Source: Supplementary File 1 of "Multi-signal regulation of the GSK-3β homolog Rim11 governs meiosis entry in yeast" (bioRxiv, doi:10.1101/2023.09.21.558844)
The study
The authors examine how Rim11, a GSK-3β homolog kinase of budding yeast (Saccharomyces cerevisiae, SK1 background), is regulated when diploid cells are starved, a condition that can induce meiosis and spore formation.

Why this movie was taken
It is part of the single-cell tracking of Rim11 by fluorescence time-lapse microscopy. Cells are in a microfluidic device at 25°C in sporulation (starvation) medium; time zero is probably the onset of starvation, but the file does not say so. Top row: phase contrast; Htb1-mCherry (red, histone H2B, marks nuclei); Rim11-mNeonGreen (green, the kinase). One cell is outlined in yellow. Bottom row: plots against time, presumably for the outlined cell, of cell size (pixels), nuclear Htb1-mCherry and nuclear Rim11-mNeonGreen fluorescence (arbitrary units). 40x objective; images every 12 min according to the methods; printed clock 0 to 22 h. No scale bar.

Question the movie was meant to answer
In individual starved cells, do the level and location of Rim11 change over time, and how does any change relate in time to what happens to the nucleus of the same cell?

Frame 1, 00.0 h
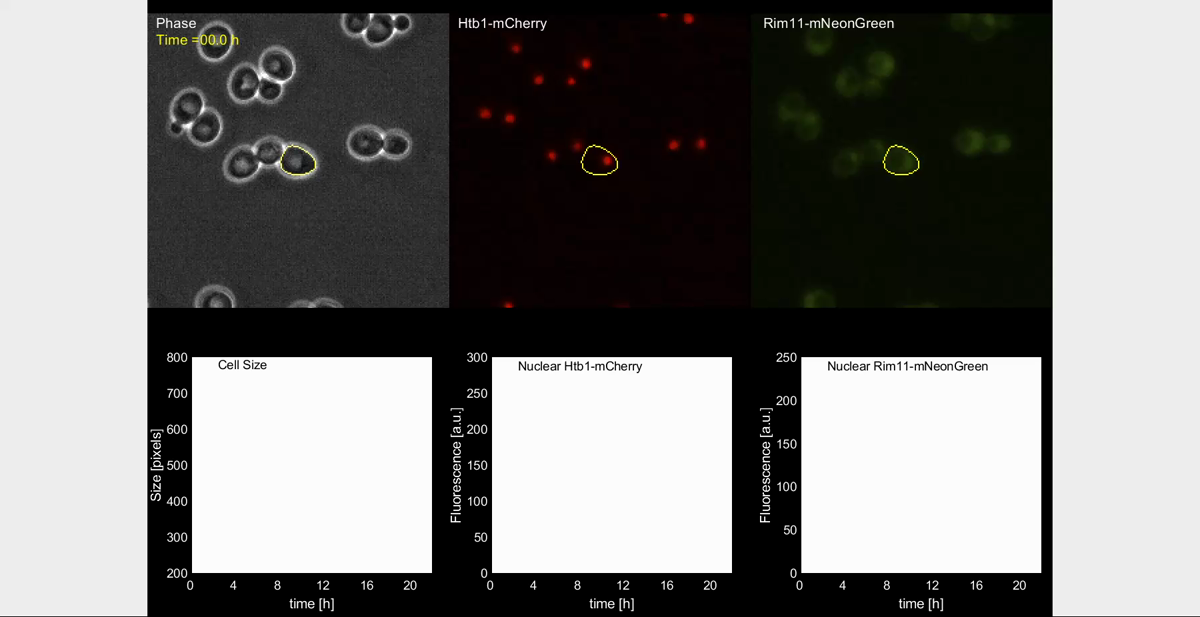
These are diploid budding yeast at the point of choosing between another mitotic cycle and meiosis. In other work, loss of nitrogen and fermentable carbon lowers PKA and TORC1 signalling and induces Ime1, the master activator of meiotic entry. Rim11 phosphorylates Ime1 and the DNA-bound repressor Ume6, helping the two associate and switch on early meiotic genes (PMC10550318), while PKA restrains Rim11. The kinase's abundance and access to the nucleus could therefore help set when a cell commits. Because Htb1 packages the chromatin, Htb1-mCherry will report one nucleus becoming two and then four if meiosis proceeds, giving a clock from the same cell against which to time Rim11.

At 0 h the cells still carry the imprint of vegetative growth: many remain in mother-daughter pairs or small clusters, and a few bear small buds, so those cells are still inside a mitotic cycle. The outlined cell holds a single compact Htb1 focus, so its chromatin is undivided; the nucleus lies off-centre, probably displaced by a large vacuole. Rim11 is already present but dim. It fills the cytoplasm around darker areas that are probably vacuoles and is modestly enriched over the nuclei, at somewhat under twice the nearby cytoplasm, so some kinase has nuclear access before any pulse. Nothing yet shows meiotic commitment, and the empty plots provide no measured baseline.

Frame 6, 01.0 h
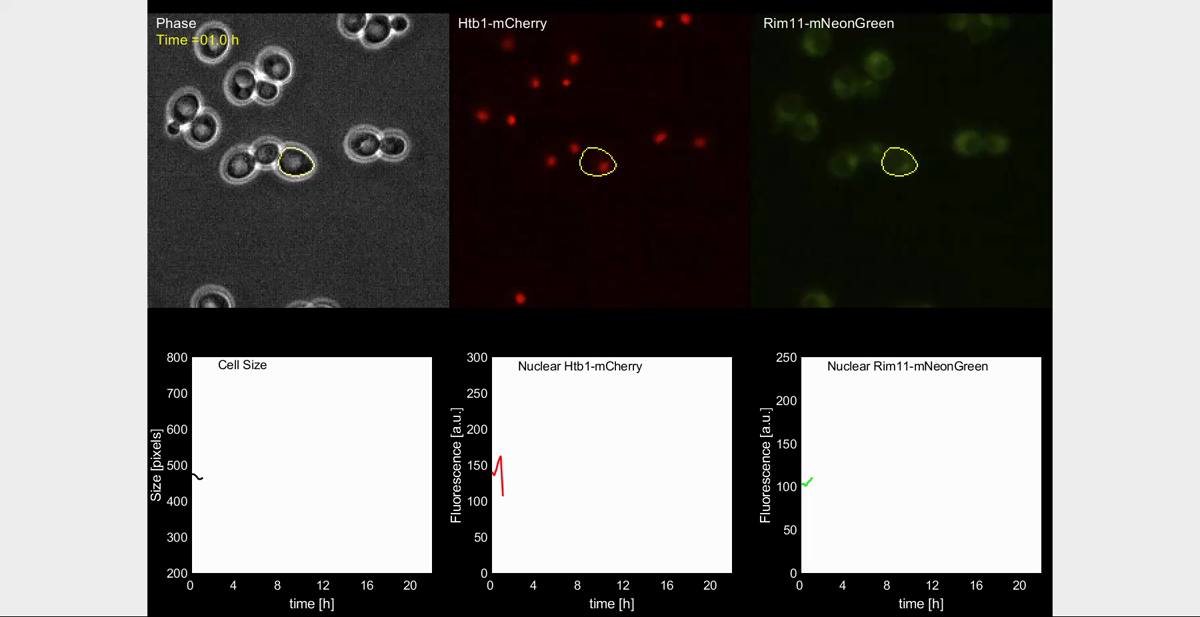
The outlined cell has not visibly entered a division programme in this first hour; it looks like a cell slowing growth while it adjusts to starvation. It keeps one Htb1 focus and roughly constant size (about 475 to 465 pixels). The small buds on its neighbours do not clearly enlarge yet, although those cells remain in a mitotic cycle begun before starvation. Slow growth fits the fall in biosynthesis expected when TORC1 and PKA signalling drop, although neither is measured here.

The cell's nuclear Htb1 reading climbs from about 140 to 160, then falls to about 105 within one 12-min interval. Histones are too stable for such a loss without division, and the focus is still single but dimmer and blurred, as are some neighbouring nuclei, so the nucleus has probably moved out of focus.

Nuclear Rim11 now has a baseline near 100-110. Its slight rise is too small to call induction, and the kinase keeps the same modest nuclear enrichment over a diffuse cytoplasmic signal, so any early meiotic signalling is not yet visible as Rim11 accumulation.

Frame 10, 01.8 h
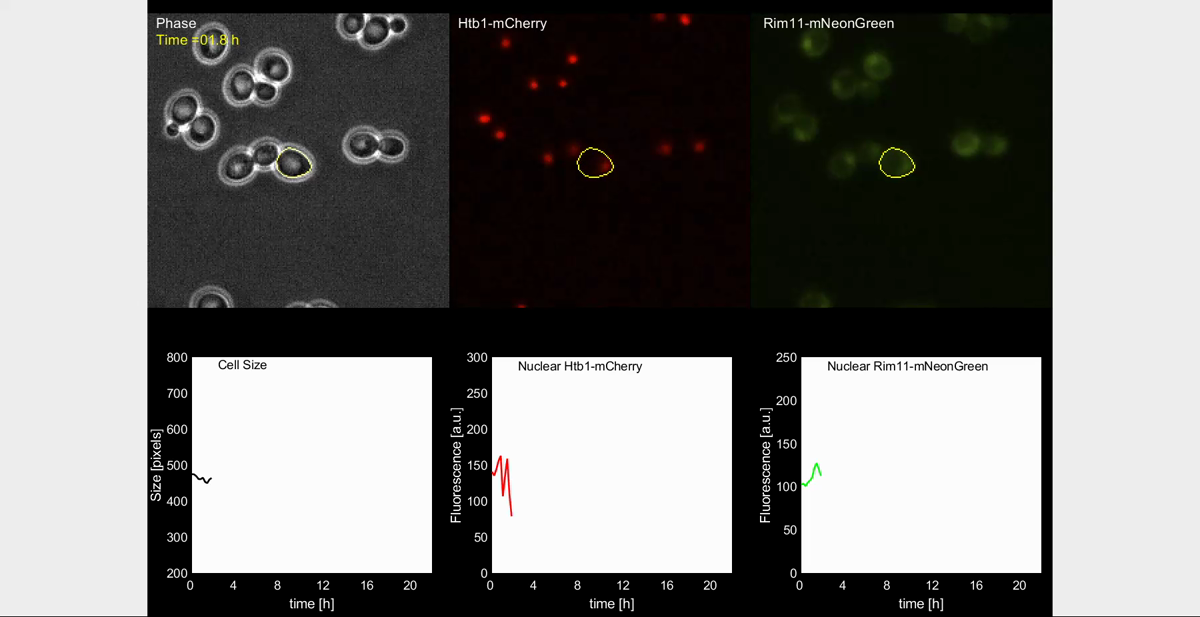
The outlined cell remains undivided, and its nucleus is probably moving in depth around the vacuole while the cell adjusts to starvation. Nuclear Htb1 recovers from about 105 to nearly 160 by 1.4 h, then falls to about 80. This quick, reversible swing supports the earlier focus explanation over histone loss. Neighbouring nuclei shift within stationary cells, and some blur while others stay sharp, which suggests that individual nuclei are moving, not only that the whole field is drifting out of focus.

Nuclear Rim11 rises to about 127, then slips to about 113. Its peak coincides with the recovered Htb1 signal and both then fall, so focus may explain part of the change. However, Rim11 was already rising when Htb1 first dropped, so a small real increase remains possible. The kinase still fills the cytoplasm around probable vacuoles, and its modest nuclear enrichment has hardly changed in the outlined cell, while a few neighbours begin to show a brighter nuclear patch. Cell size stays near 450-465 pixels and neighbouring buds do not clearly enlarge, consistent with little or no growth.

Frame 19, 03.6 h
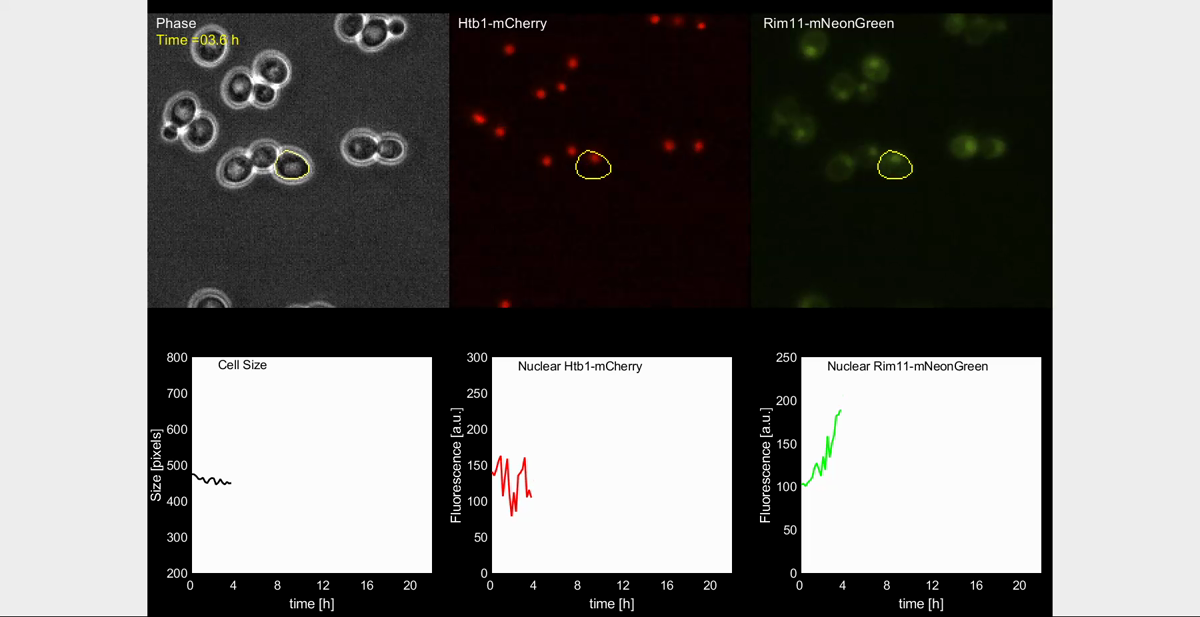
Rim11 is now accumulating in the nucleus while the chromatin remains undivided. The outlined cell's nuclear Rim11 climbs unevenly from about 113 to 190, and the modest nuclear enrichment becomes a distinct patch, well over twice the surrounding cytoplasm, over the single Htb1 focus; several neighbours show similar patches. Focus cannot explain this: between 3.0 and 3.2 h Htb1 falls from about 160 to 105 while Rim11 keeps rising. The small rise before 1.8 h, left open earlier, was therefore probably the start of this one.

Greater import, reduced export or retention by nuclear partners such as Ume6 and newly made Ime1 could each concentrate Rim11. The cytoplasm does not dim as the nucleus fills, and signal over the whole cell rises by about a fifth, so net synthesis probably contributes too. Falling PKA activity is a plausible trigger, but is not measured.

Not every cell is on this path yet. In the cluster at the top edge, a budded cell completes mitosis by about 3.4 h, its single nucleus giving one to the mother and one to the bud. At the far left another bud has enlarged slowly, and its mother's Rim11 forms no bright patch. These cells are finishing a cycle begun before starvation.

The outlined cell's nucleus shifts from one side to the other and back, probably around the vacuole. Its size drifts down to about 450 pixels, so it is not growing.

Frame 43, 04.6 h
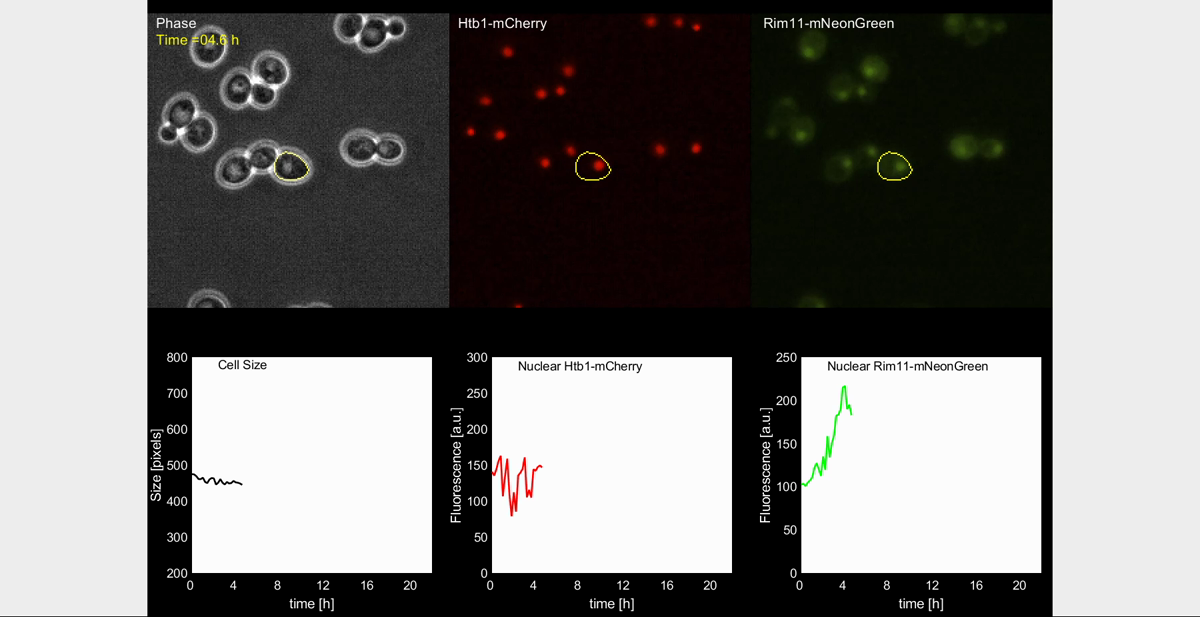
Nuclear Rim11 reaches a maximum and begins to fall while the chromatin is still undivided. In the outlined cell it climbs from about 190 to 217 at 4.0 h, which the authors mark as the pre-MI peak, then slips to about 183. Htb1 recovers from about 105 to 143 by the peak, so better focus may add to the last step up. Htb1 then holds near 145-150 as Rim11 drops, so focus does not readily explain the fall, although the drop is only slightly larger than earlier flicker.

A peak here would fit a pulse of Rim11-Ime1-Ume6 activity that starts early genes. Loss of Ime1 is an unlikely reason for the fall: in the same study's companion movie of another cell, nuclear Ime1 and Ume6 both keep rising for about 3-4 h after Rim11 peaks. Ime1 is not seen here, so what ends the pulse is unknown.

The single Htb1 focus shows that MI has not begun. Its intensity stays within its earlier range, so premeiotic S phase cannot be inferred. Several neighbours hold nuclear Rim11, but at the far left a budded cell is still finishing mitosis: its nucleus stretches toward the bud at 3.8 h and is two separate nuclei by 4.0 h, while its Rim11 stays dim. Cell size in the outlined cell stays near 450 pixels.

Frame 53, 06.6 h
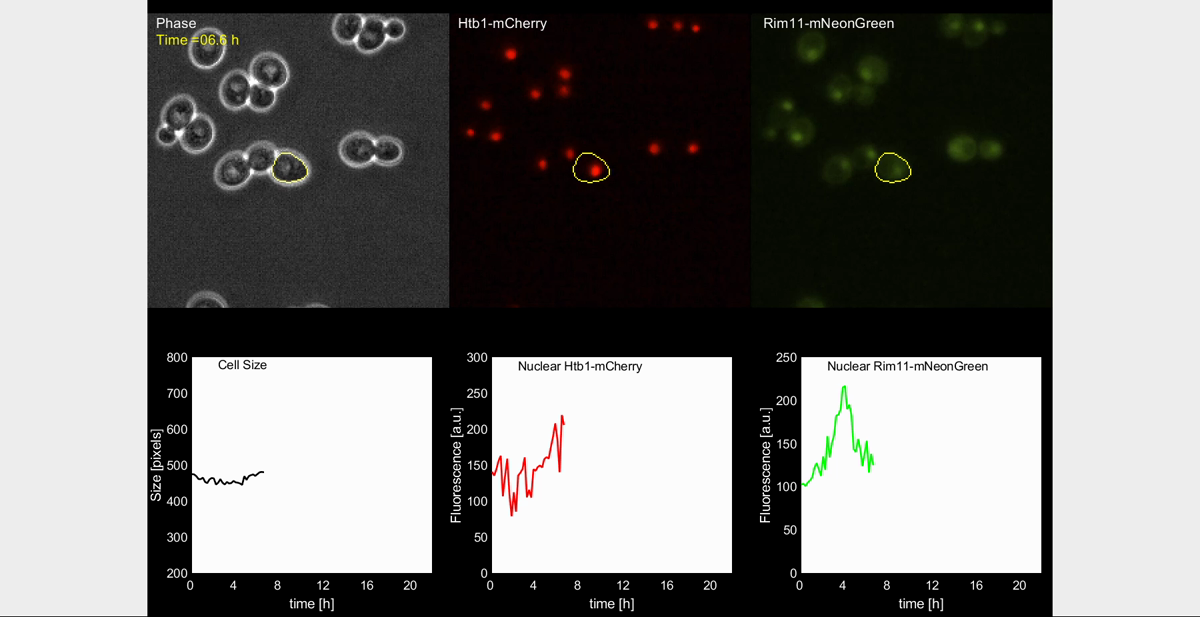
The outlined cell is now clearing most of the extra Rim11 from its nucleus, probably as it passes from starting early meiotic genes to copying its chromosomes. Nuclear Rim11 drops quickly from about 183 to 140 by 5.0 h, then fluctuates to about 125, not far above baseline. This confirms the fall that was uncertain at 4.6 h. Htb1 rises meanwhile, so lost focus cannot explain it; only the brief shared dip at 6.2 h looks like focus.

Htb1 climbs from about 148 to above 200, beyond its earlier ceiling of about 160, while remaining one focus. New histone made during premeiotic S phase would do this, although chromatin compaction or better focus could contribute.

Rim11 may be exported, degraded or lose its nuclear anchor. The cytoplasm stays about as bright as before, but the nuclear excess was only about a twentieth of the cell's signal, so export would hardly show there.

Cells progress asynchronously. The far-left mother that completed mitosis at 4.0 h was without a patch until then; its nuclear Rim11 now more than doubles into a bright patch. In this cell the kinase concentrates only after mitosis ends. In other work, forced G1 cyclin activity blocks nuclear Ime1 and meiotic entry (PMC10939502), so leaving the mitotic cycle may be what permits the rise. The outlined cell enlarges slightly, to about 480 pixels, perhaps through modest swelling.

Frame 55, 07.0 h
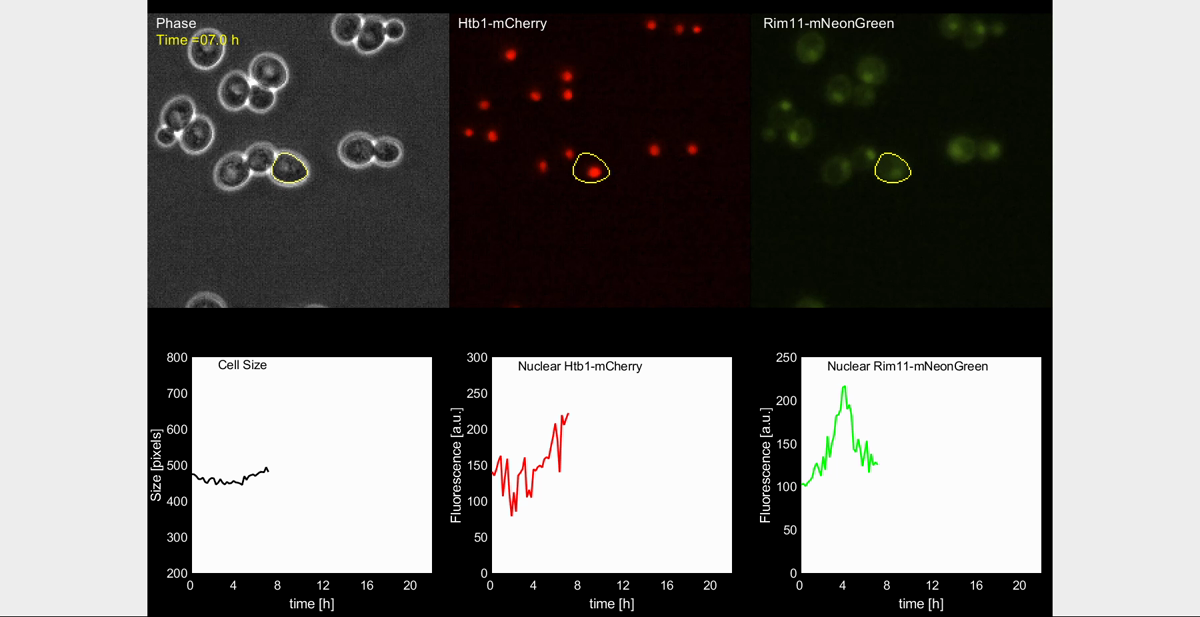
The outlined cell has settled into a state of reduced nuclear Rim11 and undivided, Htb1-rich chromatin, which would fit late premeiotic S phase or prophase I, when homologous chromosomes pair and recombine before MI. Neither process is visible here. Nuclear Rim11 flickers around 125-135 without recovering, so the pulse has ended while the cell still has one nucleus. The kinase has not left altogether: a weak patch at about twice the cytoplasmic level persists over the Htb1 focus, close to the enrichment seen at the start. Any division will come hours after the 4.0 h peak.

Nuclear Htb1 edges from about 205 to 222 and stays high in successive readings. Its focus is also larger and brighter than most neighbouring nuclei. A sustained rise fits added histone better than a moment of good focus, although compaction remains possible. The focus looks slightly broad but not split, so it gives no evidence of MI.

Several neighbours keep a brighter Rim11 patch over their nuclei, so they probably lag behind. Cell size (about 480-490 pixels) shows no clear change.

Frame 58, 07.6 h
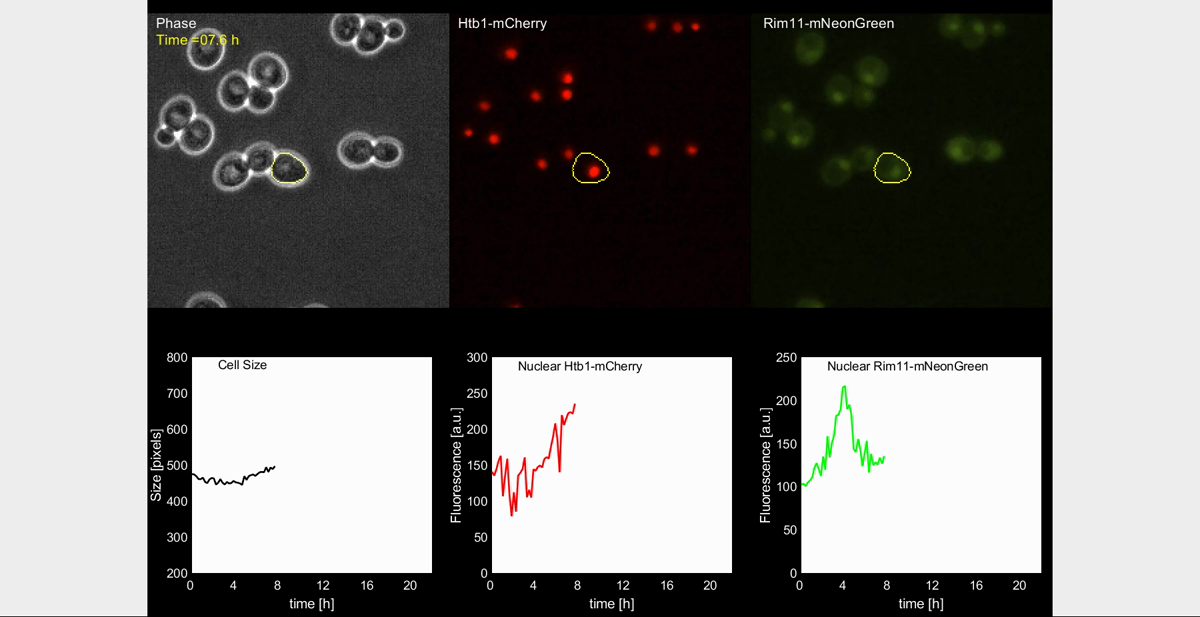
The outlined cell remains in the same state: one undivided nucleus, rich in histone, after its Rim11 pulse. This would fit a cell finishing premeiotic S phase or held in prophase I, where in other work cells wait for Ndt80 before entering MI, but neither stage is visible here.

Nuclear Htb1 edges from about 222 to 235 without the earlier sharp dips. It is now roughly 1.6 times its level near the Rim11 peak, which would suit histone added during replication, although compaction or steadier focus could contribute. The focus changes shape slightly but never separates.

Nuclear Rim11 stays near 125-135, within its flicker, so there is no second pulse. Several neighbours still show Rim11 patches over single nuclei.

Cell size, near 495 pixels, now looks like a slow gain of about 10% since 4.6 h, beginning as Rim11 fell. Swelling or stored carbohydrate made from acetate could explain it.

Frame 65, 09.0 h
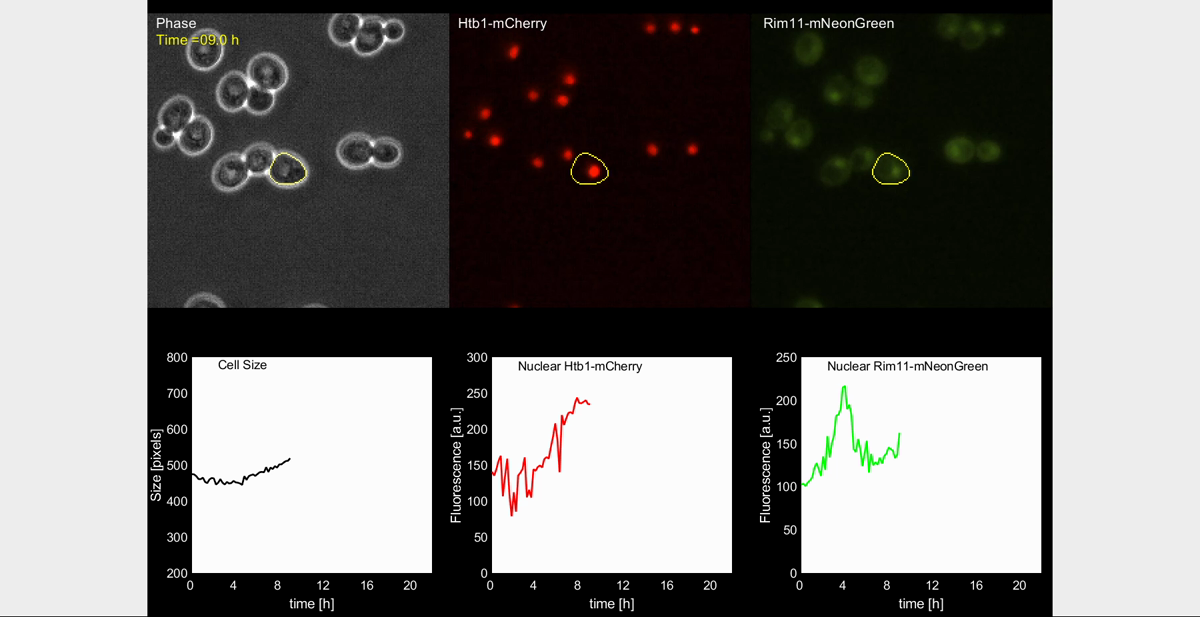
The outlined cell has probably finished adding histone to its chromatin and now waits with one undivided nucleus. Its nuclear Htb1 peaks near 243 around 7.8 h, then holds at about 235-240, ending the climb that began near 5 h. The focus has grown as well as brightened, and the cell's summed Htb1 signal is about 1.7 times its level at the Rim11 peak, so compaction alone cannot explain the rise; undivided neighbours gain only a few per cent over the same hours. A near-doubling followed by a plateau is what a completed premeiotic S phase would give, with the cell now in prophase I, although DNA content is not measured.

Nuclear Rim11 drifts to about 145, slips to about 135, then jumps to roughly 162 in the last reading. Htb1 does not rise with it, so better focus is an unlikely cause, but one reading, taken as background light also looks higher, does not establish a second accumulation. If it persists, Rim11 would be building up in the nucleus again before MI, well after early gene induction.

Cell size reaches about 520 pixels, roughly 15% above its minimum, so the slow enlargement is real and continuing.

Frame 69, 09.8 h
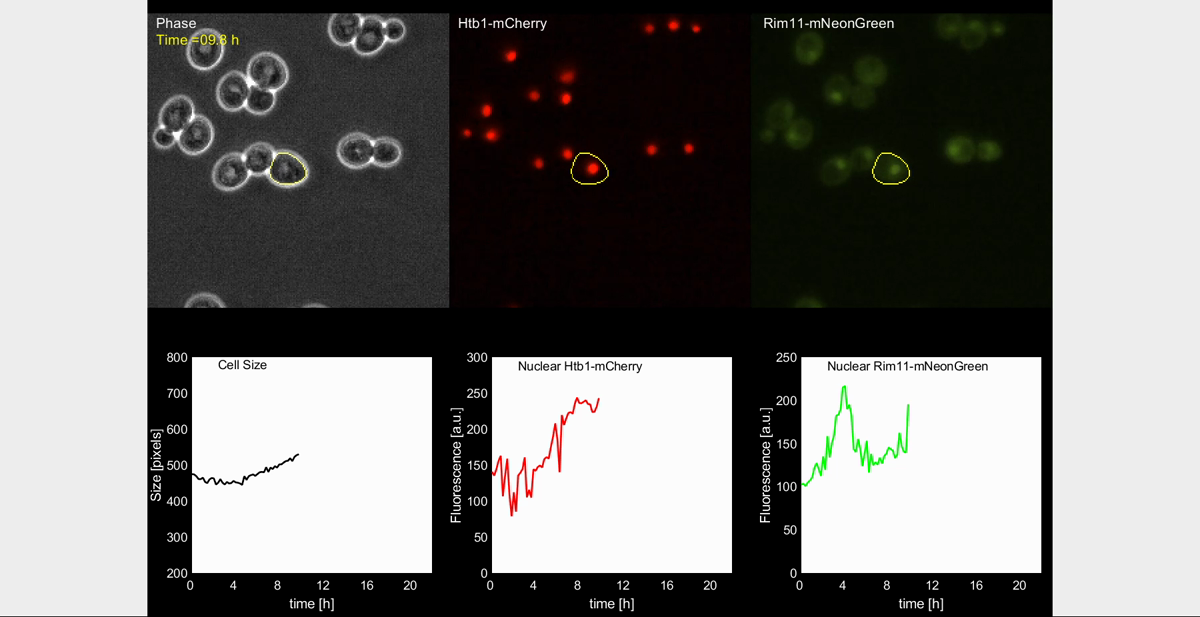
The outlined cell may be concentrating more Rim11 in its nucleus again while its chromatin is still undivided, but the rise is not yet sustained. The 9.0 h jump did not last: nuclear Rim11 slips from about 162 to 140 by 9.4-9.6 h, so that reading was a brief fluctuation. Rim11 then leaps to about 195 in one 12-min interval, near its 4.0 h peak, and the weak patch over the Htb1 focus becomes bright.

Htb1 rises only from about 230 to 242 in that step, so better focus could contribute but hardly explains a 40% gain. If real, so fast a rise suits import or retention of existing kinase better than new synthesis. The trigger is unknown, and the next readings must show whether it holds.

Htb1 otherwise stays on its plateau of about 225-242, and its single compact focus fits continued prophase I, with no sign of MI. Cell size creeps up to about 530 pixels.

